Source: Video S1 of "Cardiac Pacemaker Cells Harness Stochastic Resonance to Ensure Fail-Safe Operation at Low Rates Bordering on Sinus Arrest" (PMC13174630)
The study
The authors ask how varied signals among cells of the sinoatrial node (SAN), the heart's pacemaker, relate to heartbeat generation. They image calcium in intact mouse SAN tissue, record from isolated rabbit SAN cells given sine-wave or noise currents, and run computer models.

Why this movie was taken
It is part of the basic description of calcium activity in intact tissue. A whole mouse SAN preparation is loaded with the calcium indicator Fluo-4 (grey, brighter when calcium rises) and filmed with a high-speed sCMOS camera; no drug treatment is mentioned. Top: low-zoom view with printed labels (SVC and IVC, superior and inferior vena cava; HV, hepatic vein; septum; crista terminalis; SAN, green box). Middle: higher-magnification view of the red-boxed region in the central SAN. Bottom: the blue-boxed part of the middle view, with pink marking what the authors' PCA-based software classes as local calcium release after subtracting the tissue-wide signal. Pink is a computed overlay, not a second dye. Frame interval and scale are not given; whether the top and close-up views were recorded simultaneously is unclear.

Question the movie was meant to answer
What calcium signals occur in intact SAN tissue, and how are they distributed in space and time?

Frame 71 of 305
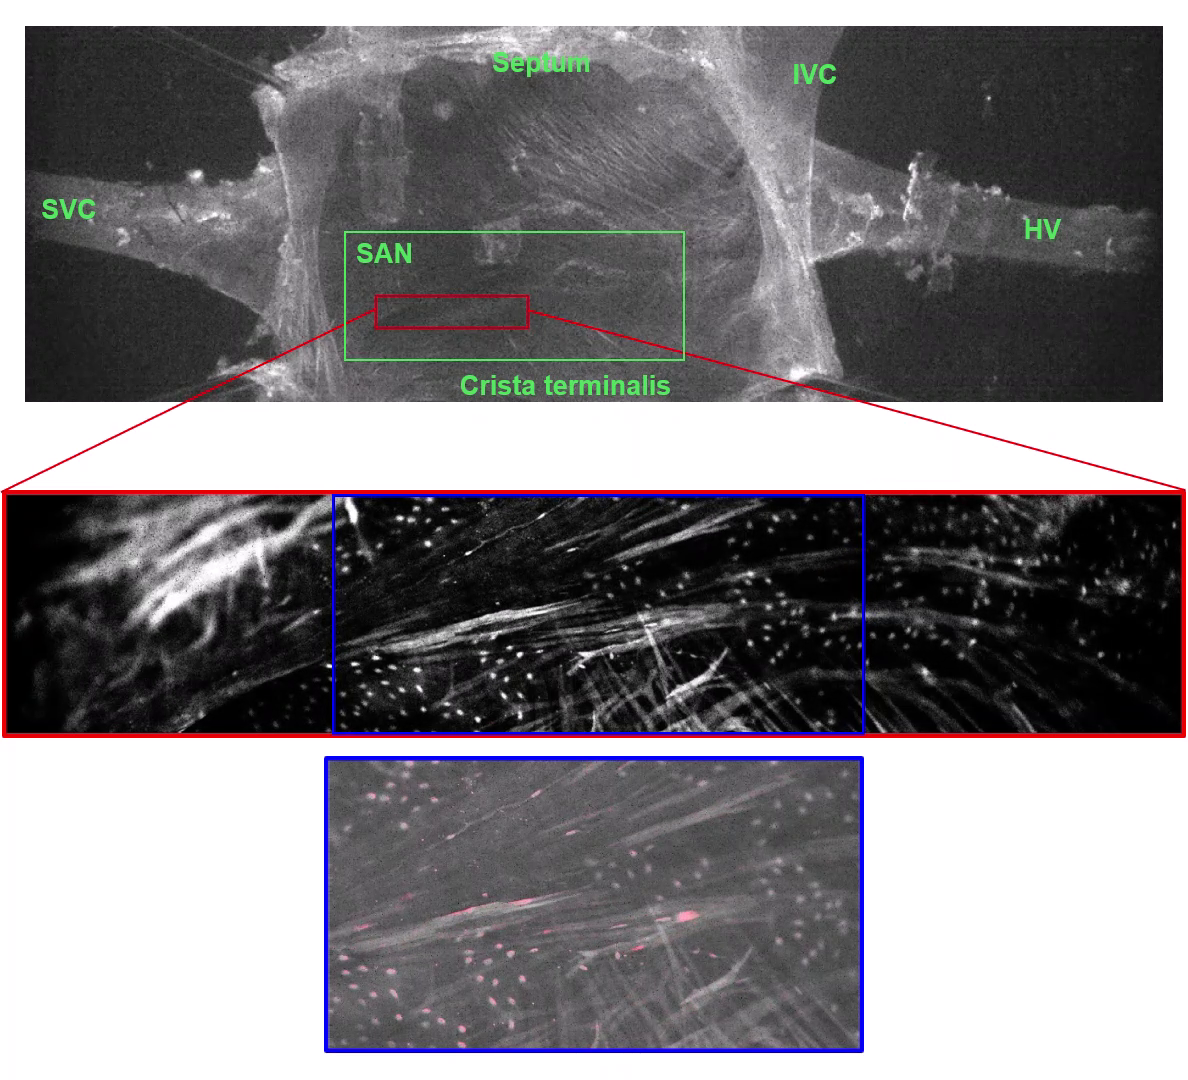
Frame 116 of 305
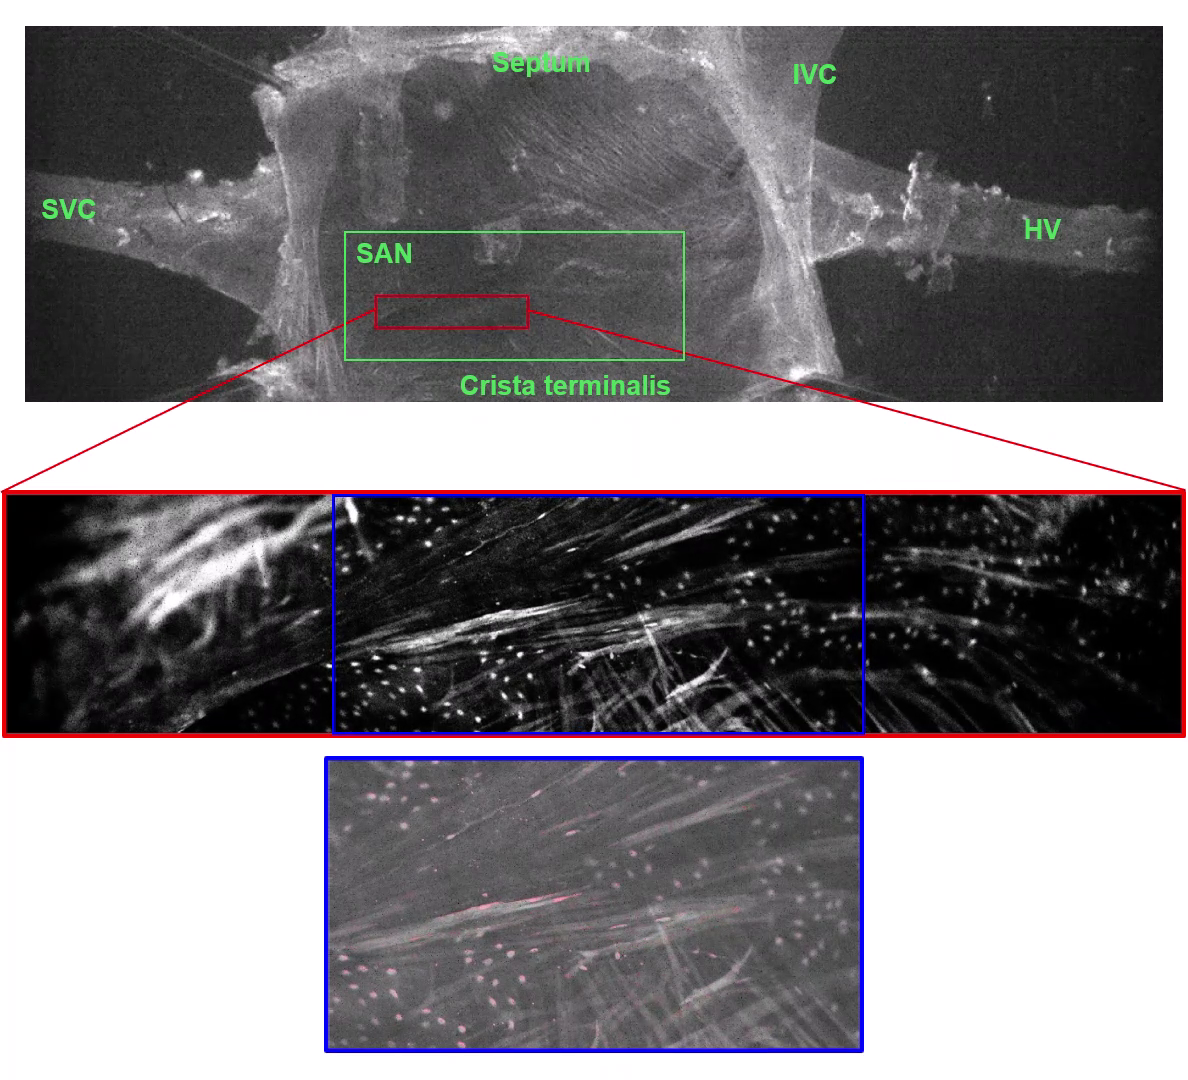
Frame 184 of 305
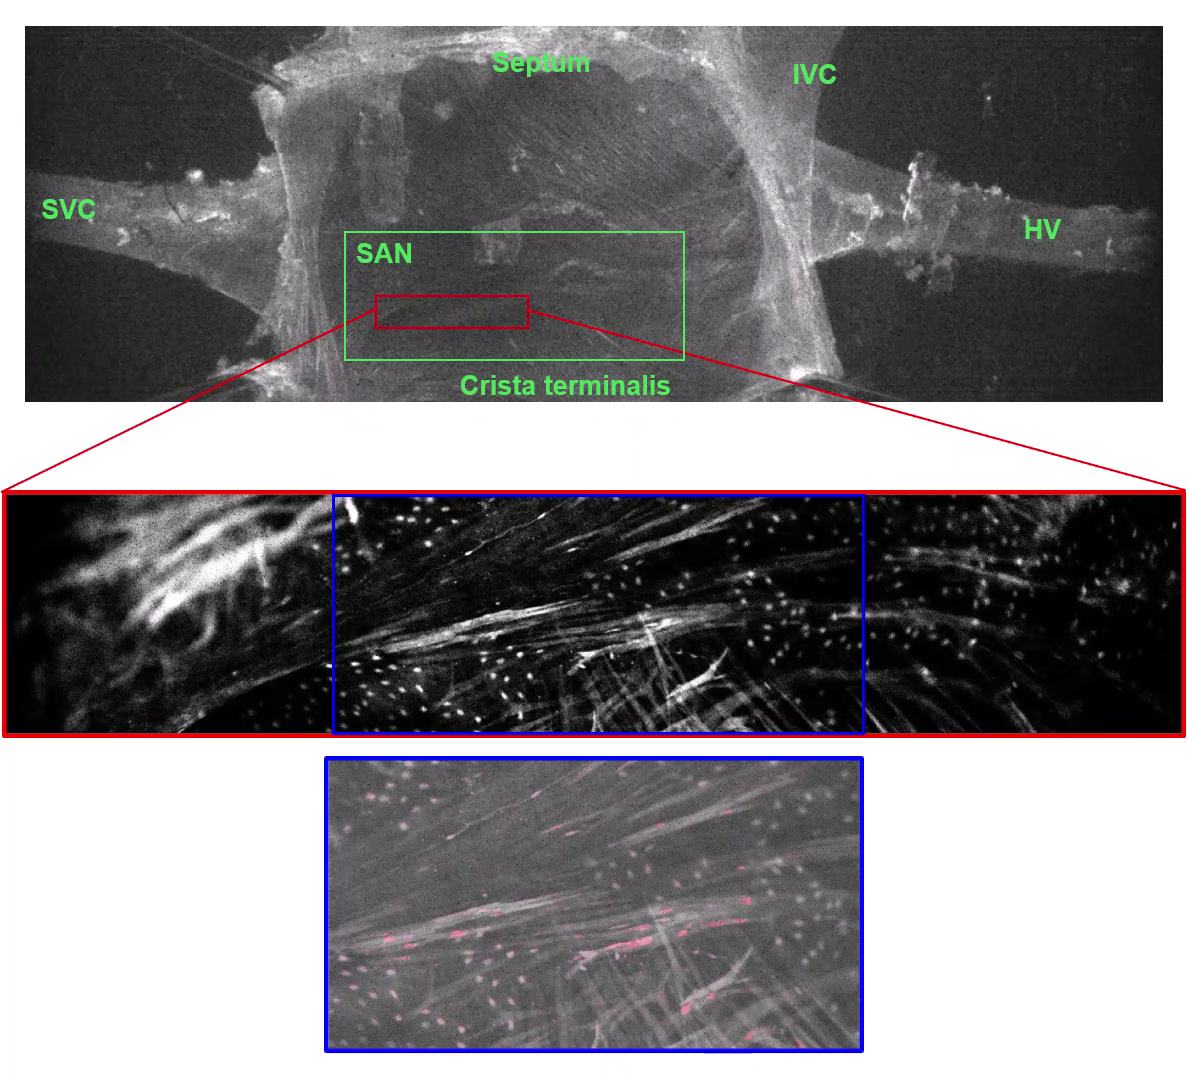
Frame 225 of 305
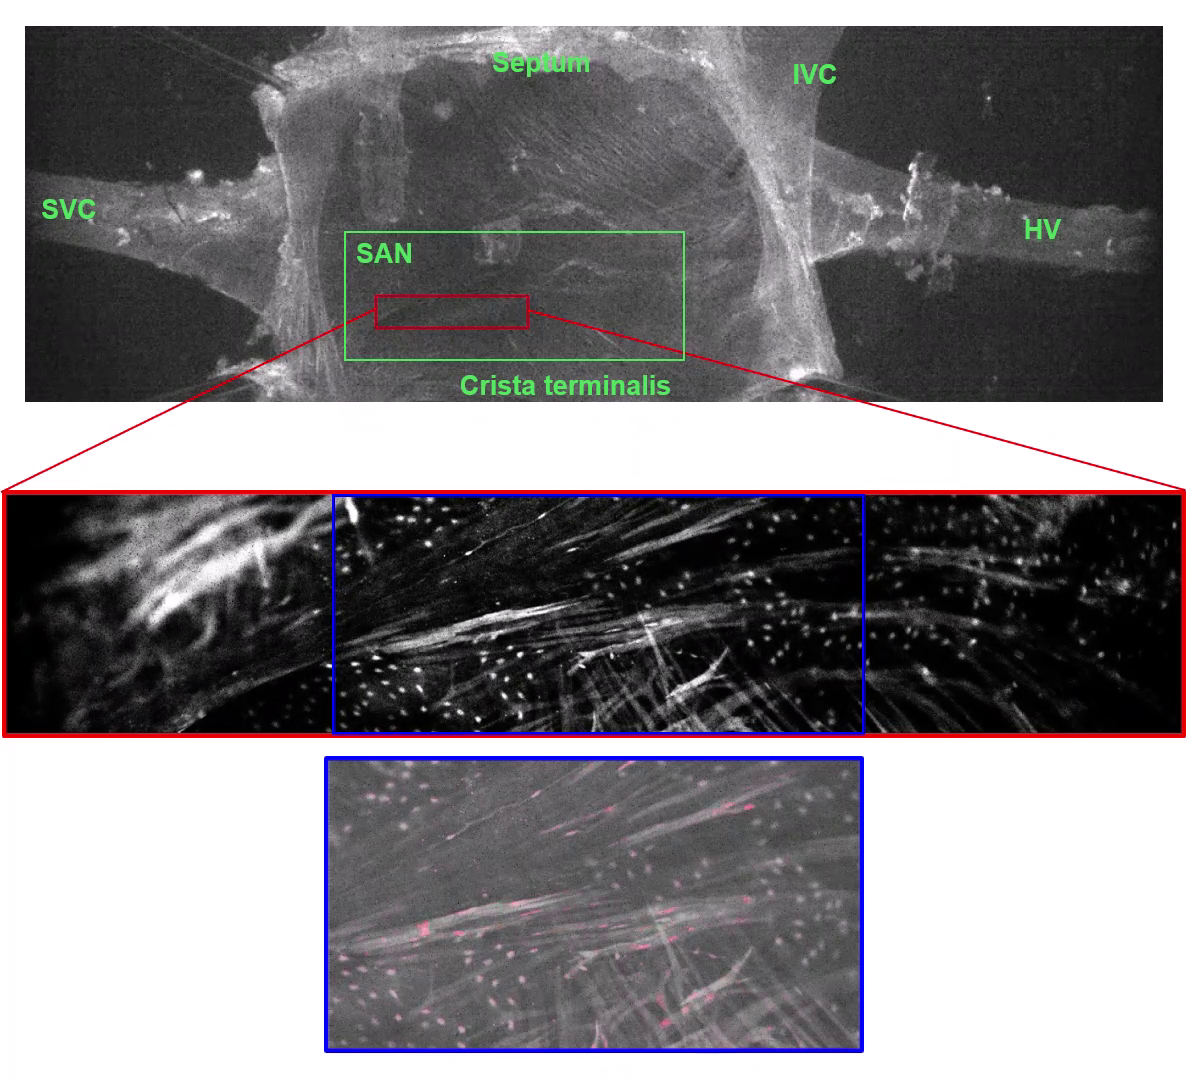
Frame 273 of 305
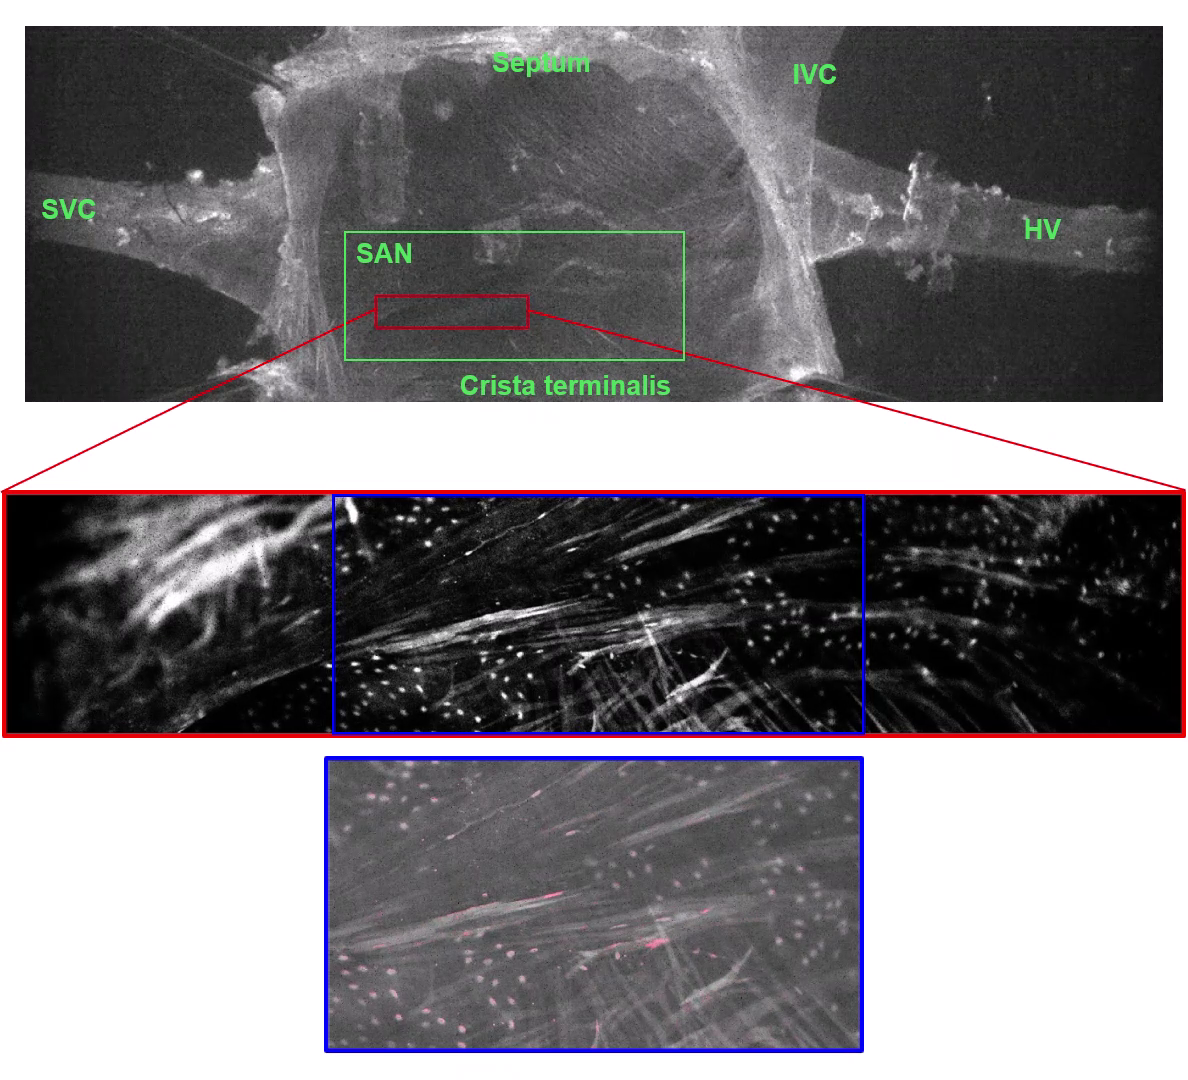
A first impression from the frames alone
A main-bundle cell gives a prolonged calcium signal on exactly every fourth beat. The segment outlasts its neighbours after the beats near frames 24, 112, 204 and 290. Counted in beats, these are numbers 1, 5, 9 and 13 of the sequence starting at frame 24, so the spacing is four beats each time. The signal begins with the shared upstroke and then lingers. Together with the two-beat alternation nearby, this means cells on one common rhythm show one-, two- and four-beat calcium patterns. Slow store refilling that reaches a release threshold every few beats, or a period-doubling-like process, could explain it. Both are guesses, and four events are few.

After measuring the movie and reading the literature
Slow calcium waves recur every few heartbeats
In heart pacemaker tissue, one tiny spot stays bright with calcium after every fourth beat (four times in thirteen beats), but this is the start of a slow calcium wave, and at most other spots such waves return after an uneven number of beats.

The reader saw something real in one small place. In the unmarked close-up, one spot in the main bundle stays bright after beats 1, 5, 9 and 13 and after none of the other nine. Late signal is 136-148 grey levels on those beats and 119-128 on the rest; by width, however, beat 9 is not prolonged. Tissue drift is under about a third of a pixel.

A kymograph shows what the signal is: the launch zone of slow calcium waves that creep along the fibre. The wave from beat 5 is still moving almost three beats later. The pattern belongs to a patch about ten pixels wide. Of 60 boxes tested around it, none returns all four beats at one fixed threshold, and five return three of them alone. 'A cell' is therefore more than the pixels show.

Is four special? Not across this tissue. Intervals at 28 separated sites run from one to twelve beats, mostly four to six. In S1, 0 of 2 automated sites with at least four events are evenly spaced. In the other recordings the counts are 6 of 36, 2 of 42 and 5 of 44, with a strict four-beat pattern at one site each. These exceed what random release with a minimum gap predicts, so real locking in a few segments remains possible. The sites are not fully independent, and some traces are noisier than the event lists suggest.

When do waves start? In S1, 34 of 44 long events begin near the upstroke, falling to 10 of 19 at a stricter threshold. Among events that clearly move, the counts are 14 of 20 and 4 of 12. This does not carry over fully: in S2 only 10 of 51 moving events start near the upstroke, the number chance gives, though 42 of 51 start in the first 40% of the cycle. Upper S3 lies between, 59 of 115. The safe statement is that waves favour the early part of the beat.

The cause is untested. A local recovery time after each wave fits the rarity of short gaps in S1 and S2, but this rarity is weak in S3. Stores, voltage and beating rate were not measured or changed.

The paper already reports rhythmic, low-frequency waves along cells, plots uneven multi-beat events in Figure 1C and shows the detection method in Figure S1. I found no beat-interval or onset analysis there. Wave refractoriness in heart muscle is known, and two likely relevant papers could not be opened. I rate this a new case of a known kind. Long recordings at changed beating rates would decide between recovery and locking.

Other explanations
1. Genuine n-beat locking, including four, in a minority of segments: about 25%. FOR: all-equal sites 6 of 36 in S2 (0.63 expected with minimum gap up to 3), 2 of 42 in upper S3 (0.26), 5 of 44 in lower S3 (0.12), P 0 to 0.025 in 1000 draws. Only 10 of the 13 are multi-beat patterns in a check's list, which left out sites with mean gap of 1.5 beats or less. AGAINST: 0 of 2 in S1, where the claim was made; the all-four pattern is 1 site in each of three recordings (P 0.138, 0.069, 0.024); traces are less clean than the lists; sites may share a cell or wave; a fairly narrow interval distribution without locking, not simulated, could also give equal gaps.
2. Wave clock independent of the beat: about 6%. FOR: some events start off-beat in every recording; S2 lacks upstroke locking. AGAINST: onsets favour the early part of the cycle in all three recordings tested.
3. Random independent release: about 4%. AGAINST: checks.
4. Motion, compression, display or splice artefact: about 3%. AGAINST: a check drift and fibre-following tracks.
Two overlapping cells sharing the spot is not excluded and is compatible with the main reading; it would undercut 'a cell'.

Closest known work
Nearest opened: PMC13174630 (source): the same waves, already called rhythmic and low-frequency. Left as new: intervals counted in beats, early-cycle onset, and the minority of evenly spaced sites.
PMC6062622 (passages opened): calcium waves in individual myocytes of rat trabeculae, a refractory period after the stimulated twitch, then aligned release. Same recovery logic; differs in being ventricular, provoked by isoproterenol and caffeine, with waves between beats.
PMC7641277 (passages opened): nonfiring cells and subthreshold calcium signals in intact mouse SAN; no multi-beat wave intervals seen.
PMC10150214 (passages opened): review of SAN local release.
PMC5796647 (opening only): late sparks at sites that failed or recovered early. PMC9067505 (opening only): release refractoriness and atrial alternans.
Could not be opened: PMC9665107, earlier SAN calcium imaging, and PMC2967435, release timing in intact rat heart. Either could already contain this.

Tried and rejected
Exact four-beat rule across the tissue: rejected. Independent random release: rejected. My own earlier claim that waves start at the upstroke in all recordings: narrowed, because it fails for moving events in S2. My own argument that a four-beat minimum gap forces the 1,5,9,13 pattern is true arithmetic (one placement of 715) but a four-beat minimum is not measured, and gaps of 1-3 beats occur at other sites. Searching all four phases found small patches at other phases too, so this site is a selected pick. Drift rejected; two near-duplicate frames, 2 and 205, are too few to matter. Not run: a narrow-interval null without locking; full-length independent recordings. Left-edge two-beat signals are out of focus and not interpreted. Pink overlay not used, because bottom-panel upstrokes differ from the middle panel's. No speed in um/s, because this panel has no time or length scale.

